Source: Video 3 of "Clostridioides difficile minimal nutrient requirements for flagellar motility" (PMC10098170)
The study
The authors film the flagellated gut bacterium Clostridioides difficile (strain 630 Δerm) in defined mixtures of amino acids and carbohydrates, and track single cells with software (YSMR) to measure how nutrients affect swimming speed.

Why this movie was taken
It is one of three example videos from the first defined-medium test; the others show a control and seven amino acids without glucose. Here the cells were washed and resuspended in PBS with 0.2 g/L glucose as the only added nutrient, no amino acids, plus 3.6% polyvinylpyrrolidone to adjust the viscoelasticity of the medium. The sample was prepared anaerobically and sealed under a cover slip; filming began 15 min after sealing. Single greyscale panel, 10x objective, no fluorescent marker described; the bacteria are the small light rods on a dark background. Recordings were 3 min at 30 frames per second; which part this clip covers and its playback speed are not stated. No clock or scale bar is visible in the frames shown.

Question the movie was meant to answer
How much, and in what way, do the bacteria move when glucose is the only nutrient supplied?

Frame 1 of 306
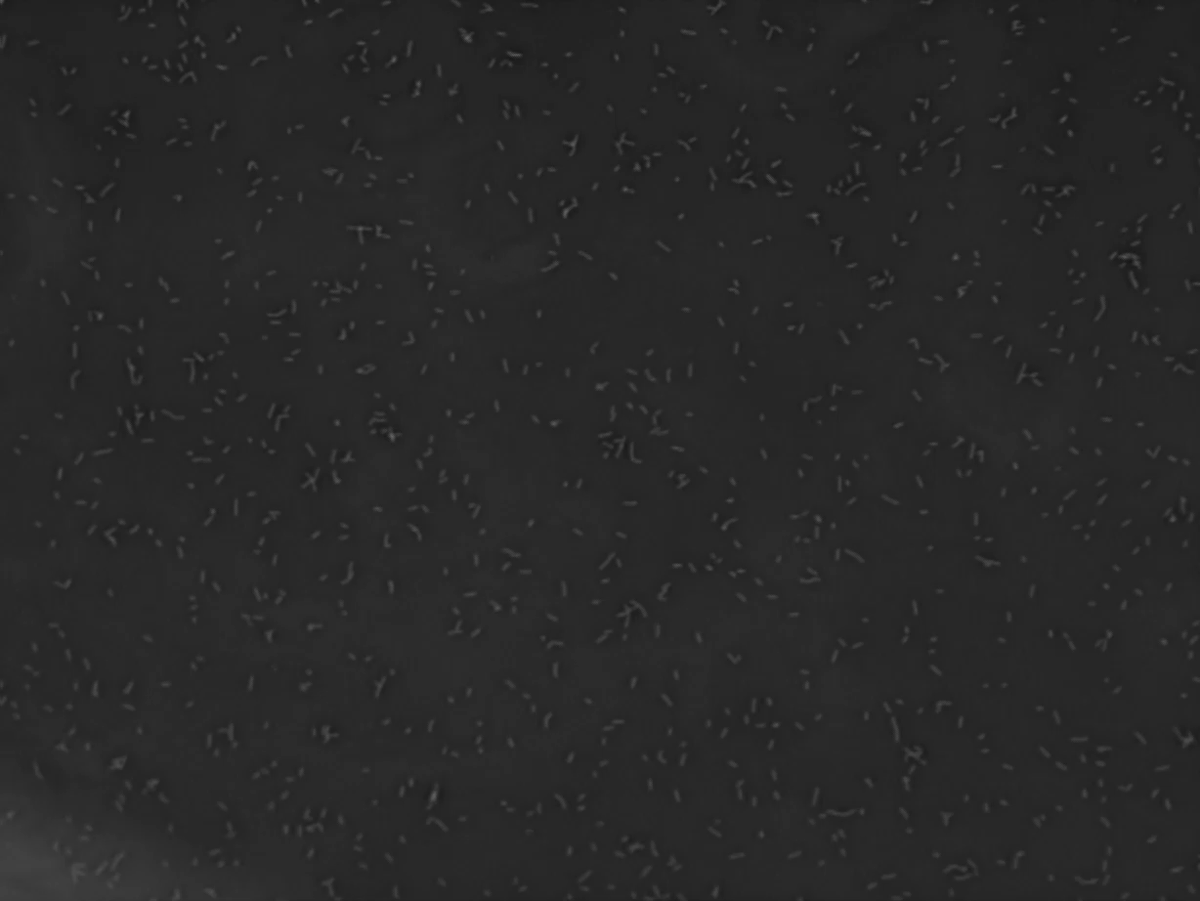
Hundreds of *Clostridioides difficile* cells lie in a thin sealed film of buffer, with glucose as their only added nutrient. In this species, flagella project from around the cell body, and each is a helical filament turned by a membrane motor that draws on an ion gradient, probably of protons. As a strict anaerobe, the cell cannot sustain that gradient with oxygen respiration. From other work, it ferments sugars and also pairs amino acids in Stickland reactions, which yield ATP and help the Rnf complex export ions. With amino acids withheld, glycolysis would have to supply ATP, which the membrane ATPase can spend pumping ions outward. The experiment asks whether that route, plus any reserves surviving the wash, keeps flagella turning. The polyvinylpyrrolidone gives the flagella a more mucus-like medium to push against.

At the start, most cells are separate short rods pointing in all directions, with no shared alignment to suggest flow. Some longer or bent forms are probably dividing pairs or short chains, and a few cells touch in small clusters, which could hinder swimming. The flagella are too thin to see here, and one still cannot separate swimmers from idle cells; displacement in later frames must do that.

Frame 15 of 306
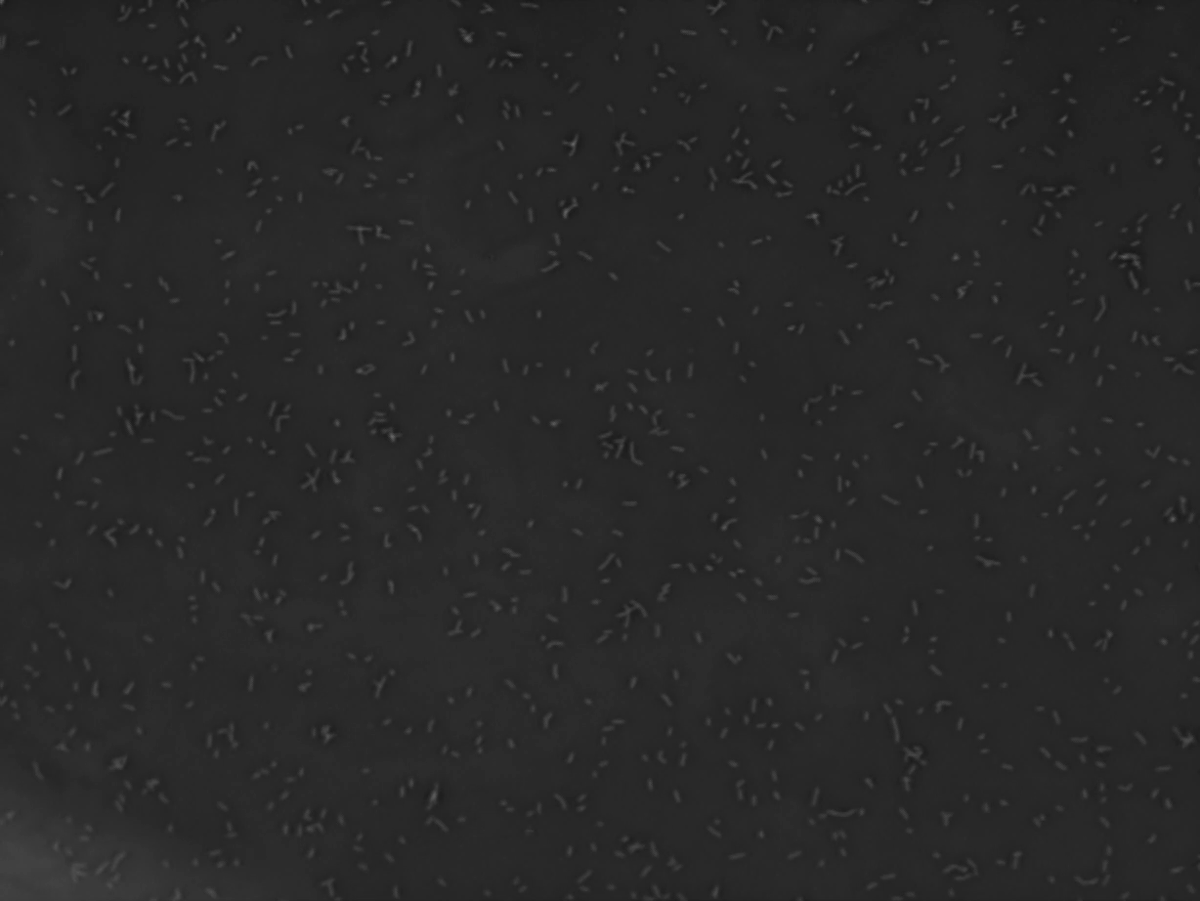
Nearly all the cells stay put, so glucose alone is not setting this population swimming. Most rods, bent forms and clusters keep position and angle relative to their neighbours, and the lack of a shared shift argues against flow.

At least three rods do advance along their own long axes, by about a third to two fifths of a body length: one near the centre heading for another single rod, a longer one just below the centre, and a short one in a loose group far from both. They head in different directions while their neighbours stay still, which a current would not produce. Half a second (if playback is real time) is too short to call these runs.

In 3.6% polyvinylpyrrolidone with rich medium, this strain has swum at median speeds of about 6 to 13 µm/s [PMC8333305], so a working swimmer should cover roughly a body length here. The still majority probably have too little ion gradient for propulsion, but cells stuck to glass would look the same, and the viscous polymer damps Brownian jiggling that might reveal free cells.

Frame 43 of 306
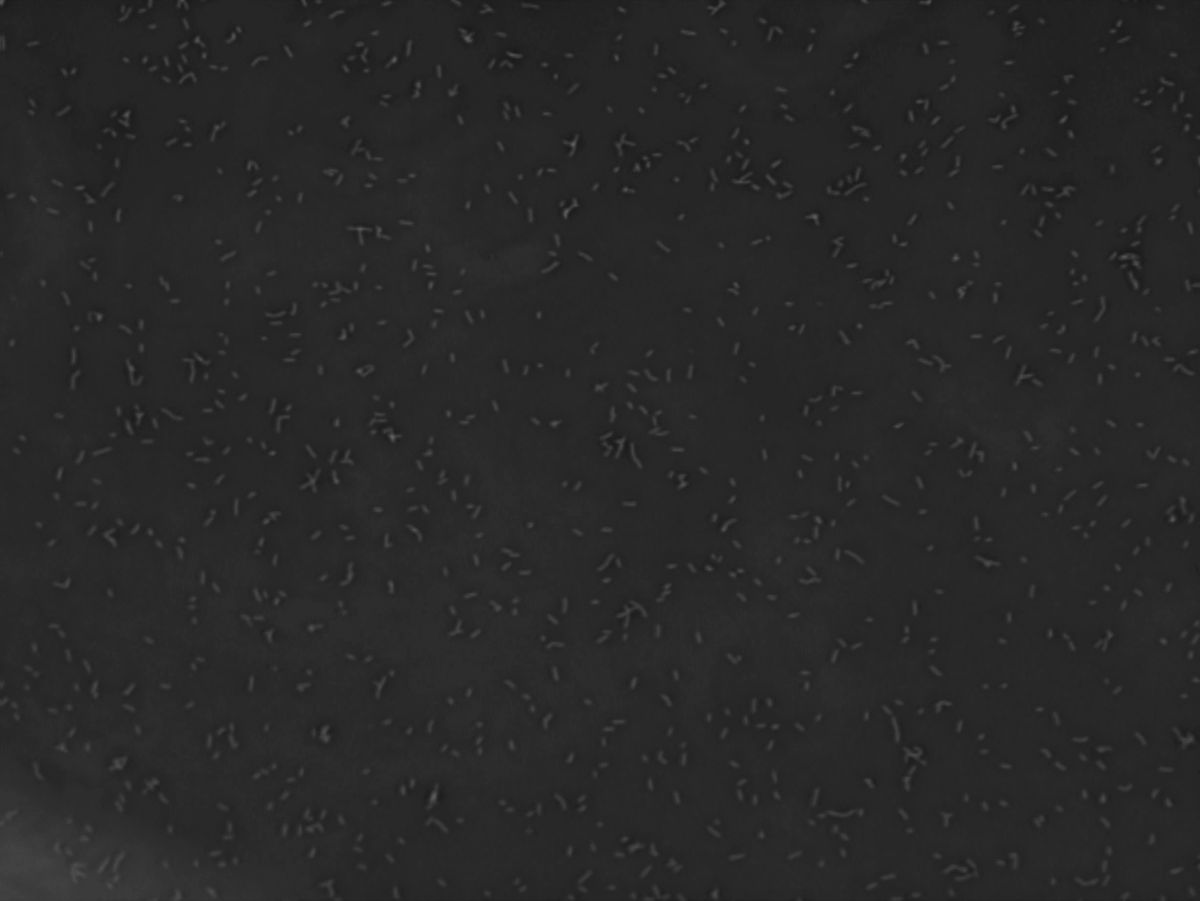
Most of the population is at rest, but a few rods are now plainly swimming. Over about 0.9 s (if playback is real time), the near-central rod advances almost one body length toward the single rod ahead of it, the longer rod below the centre a little over half its length, and the short rod in the loose group about a full length, until it overlaps a small cell. Each moves along its own long axis, as flagellar thrust would produce, while the cells beside it shift by only a few hundredths of a length. A rod that stuck out of a compact cluster slides into it, and one beside a long wavy chain moves off from its neighbour. Brownian motion in this polymer would give no such steady, axial advance, and the varied headings do not fit flow.

So some motors receive enough ion gradient to turn, from glucose or from reserves that survived washing. For the rest, idle motors, adhesion along the body, or flagella sheared off in washing all remain possible. Glycolysis can yield ATP without amino acids, but spending it on ion pumping through a reverse-running ATPase is costly [PMC6384274].

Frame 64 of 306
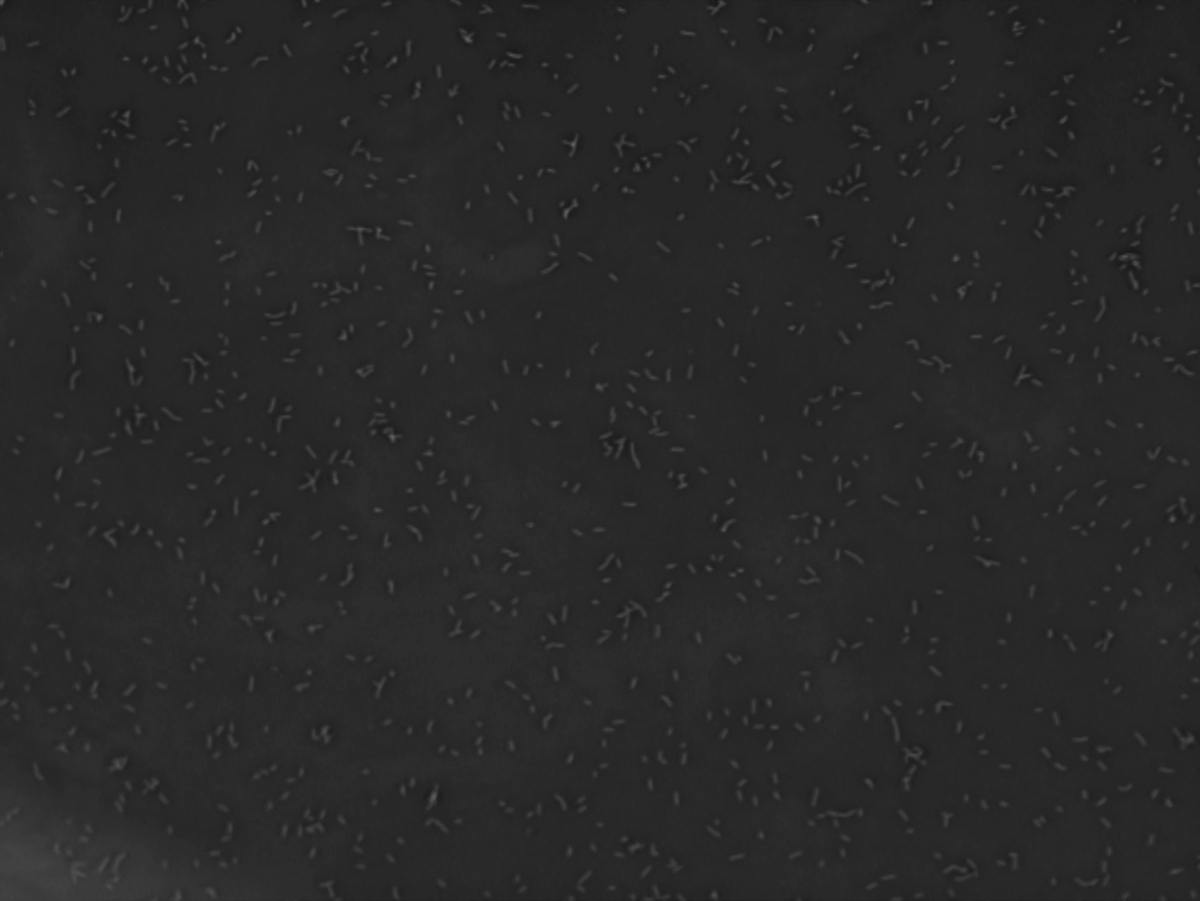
The population remains mostly immobile, while its few swimmers continue on course. The near-central rod advances by more than half a body length toward the rod ahead, and the longer rod below the centre by a little under half, each holding its heading for roughly two seconds of real-time playback. A persistent, straight path along the cell axis is a run, driven by flagella rather than passive shifting. At the compact cluster, a rod emerges on the side opposite the one that slid in, probably the same cell passing through or over it. The rod near the wavy chain reaches it. In the loose group, the short swimmer slows as it overlaps the small cell, and elsewhere an isolated rod begins to creep forward.

The contrast shows that the buffer and polymer permit swimming, so the stillness of most cells must lie in the cells or their attachment. Clostridia can reoxidise NADH by making products such as butyrate or ethanol from sugar, so glucose may yield some ATP while the membrane gradient stays too weak in most cells without Stickland reactions and the associated Rnf ion export. Adhesion or lost flagella would look the same.

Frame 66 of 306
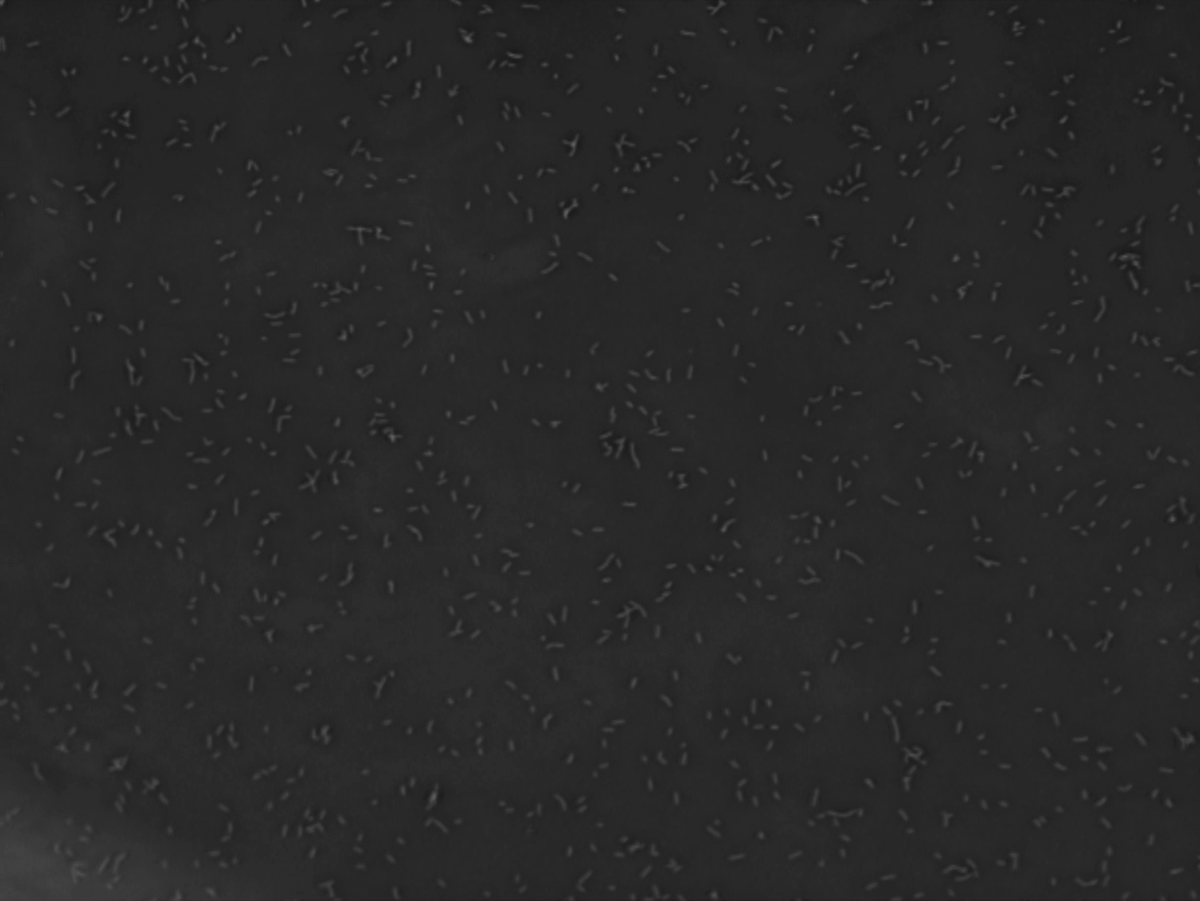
No cell moves visibly here: single rods and the branched clusters keep their positions and angles. This is uninformative about slow swimming, because if playback is real time the interval is under a tenth of a second. Even the near-central rod and the longer rod below the centre, which were already running, would advance less than a tenth of a body length in it at their present pace.

What the interval does argue against is fast motion, such as a sudden dart or a sharp reorientation, since no cell jumps or flips. The few active cells therefore move smoothly, at about half to one body length per second, and the rest deliver no detectable thrust. Nothing here separates weakly energised motors from cells held to the glass.

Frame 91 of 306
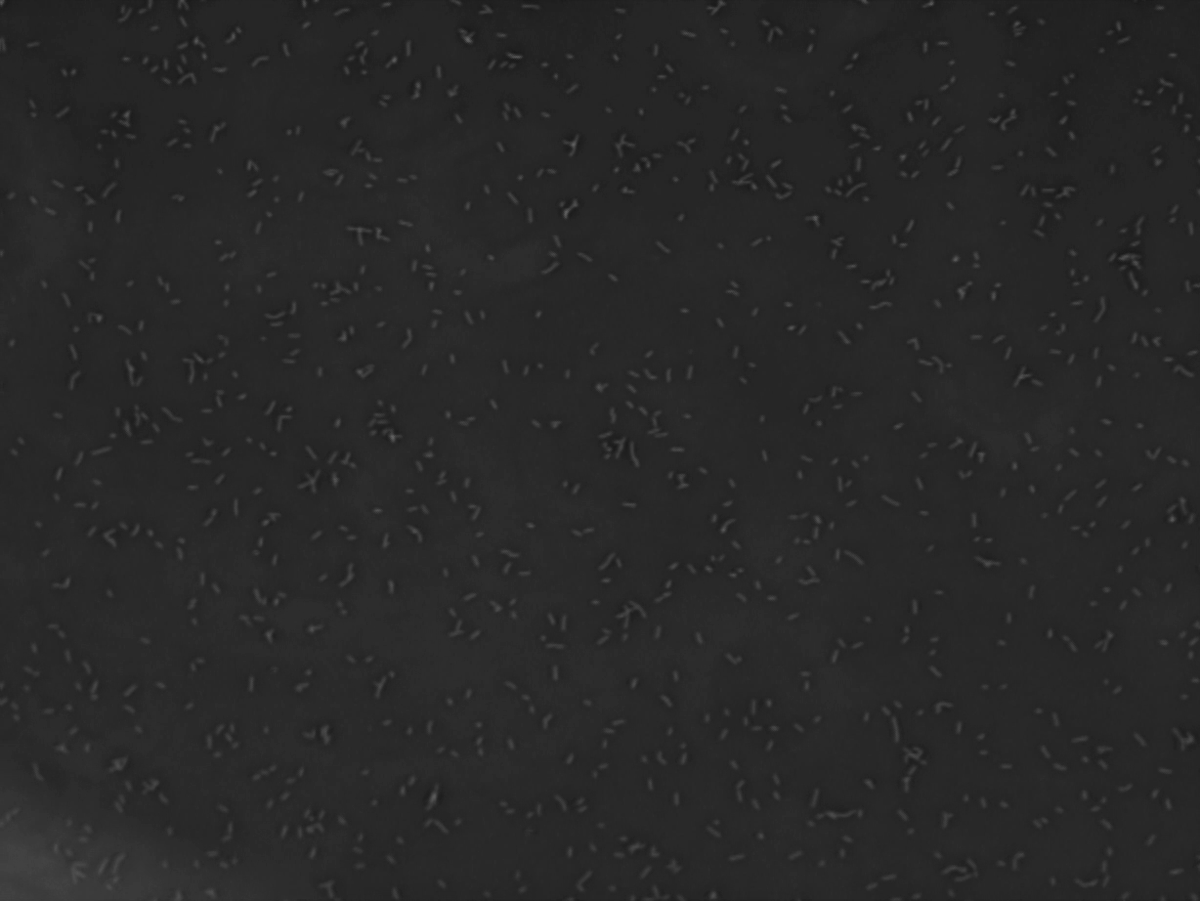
A handful of cells keep propelling themselves through an otherwise still population over about 0.8 s (if playback is real time). The near-central swimmer closes the last gap and nearly touches the rod ahead of it. It has now held a nearly straight course for some three seconds, at close to one body length per second, perhaps 5 µm/s for cells of typical length, which Brownian motion in this polymer cannot produce. The longer rod below the centre draws level with a smaller rod and slides past it. That smaller rod has turned steeply since the swimmer came near, so it is free to rotate and was probably nudged or dragged round.

In the loose group, the short swimmer passes the small cell it had overlapped and moves on by almost a body length. A rod draws away from the compact cluster, and the isolated rod advances by about half a length. Their headings differ and their neighbours do not follow, so a current is unlikely. Swimming without supplied amino acids is thus possible for a very small minority, probably on glucose or stored reserves.

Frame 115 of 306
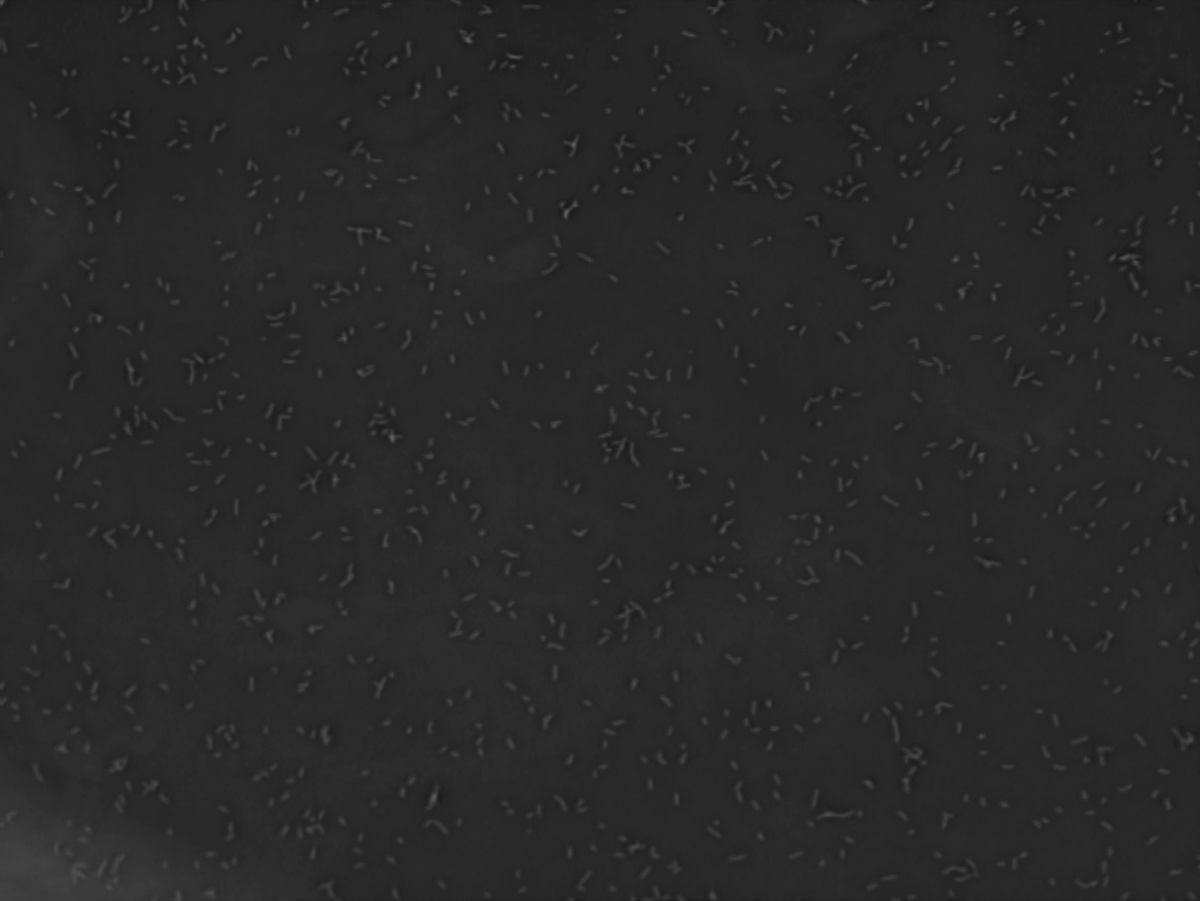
The near-central swimmer meets the resting rod and slides partly over it, so that two cells lying almost end to end become one V-shaped outline. The resting rod hardly moves, which suggests that it is held to the glass, while the swimmer is free enough to overlap it. The V is a contact between two separate cells, not a dividing pair.

Below the centre, the longer swimmer advances by almost half its length toward a bent cell lying across its path. The rod that left the compact cluster moves off by about a body length, its fastest progress yet, and the isolated rod and the short swimmer each advance by about half a length. Almost every other rod, and the branched clusters, hold position and angle over this 0.8 s (if playback is real time).

The cells had glucose for at least 15 min before filming, so delayed uptake is an unlikely reason for the still majority. Without external amino acids, cells could make new sugar-use enzymes or replace lost flagella only from reserves or recycled protein. That is a guess, and these frames cannot separate it from a weak ion gradient or adhesion.

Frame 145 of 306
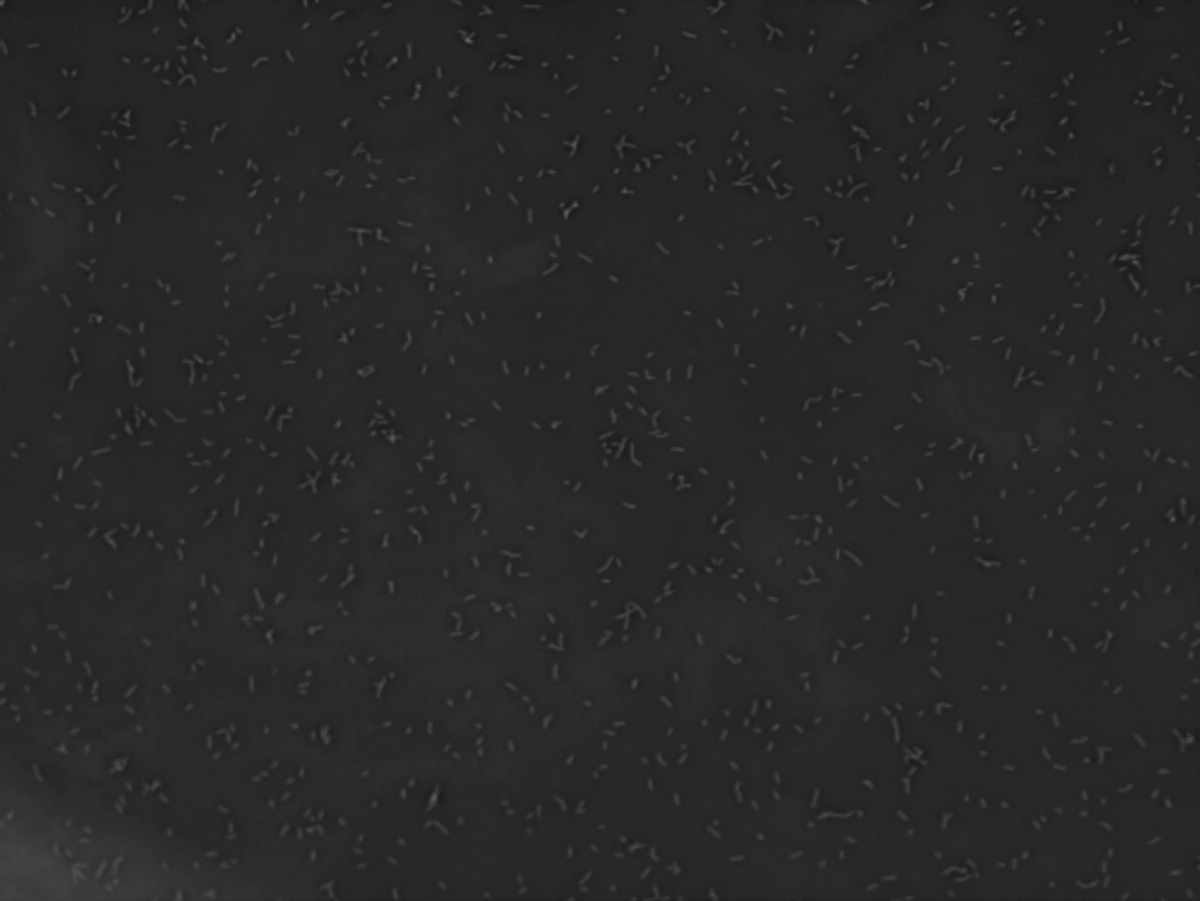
Two swimmers are now blocked by other cells, and another turns back. Near the centre, the swimmer lies deepest over the resting rod, stops, and by the end has begun to back out, slightly opening the V. Below the centre, the longer swimmer reaches the bent cell and presses its leading end against it, forming a second V. The isolated rod reverses without swinging its body round, as if its flagella had changed their direction of rotation. In earlier work this strain swims in just this way in polymer, in alternating forward and backward runs separated by a short stop without tumbling [PMC8333305]. That makes flagellar propulsion the best explanation for these few cells, although flagella are not visible here.

The majority still generate no propulsion over this second (if playback is real time). A typical rod has wandered by only about an eighth of its length and turned by a few degrees since the start, about what a thermally driven cell might do in this polymer. Many are probably resting on or weakly stuck to the glass, though idle motors alone could leave free cells nearly as still.

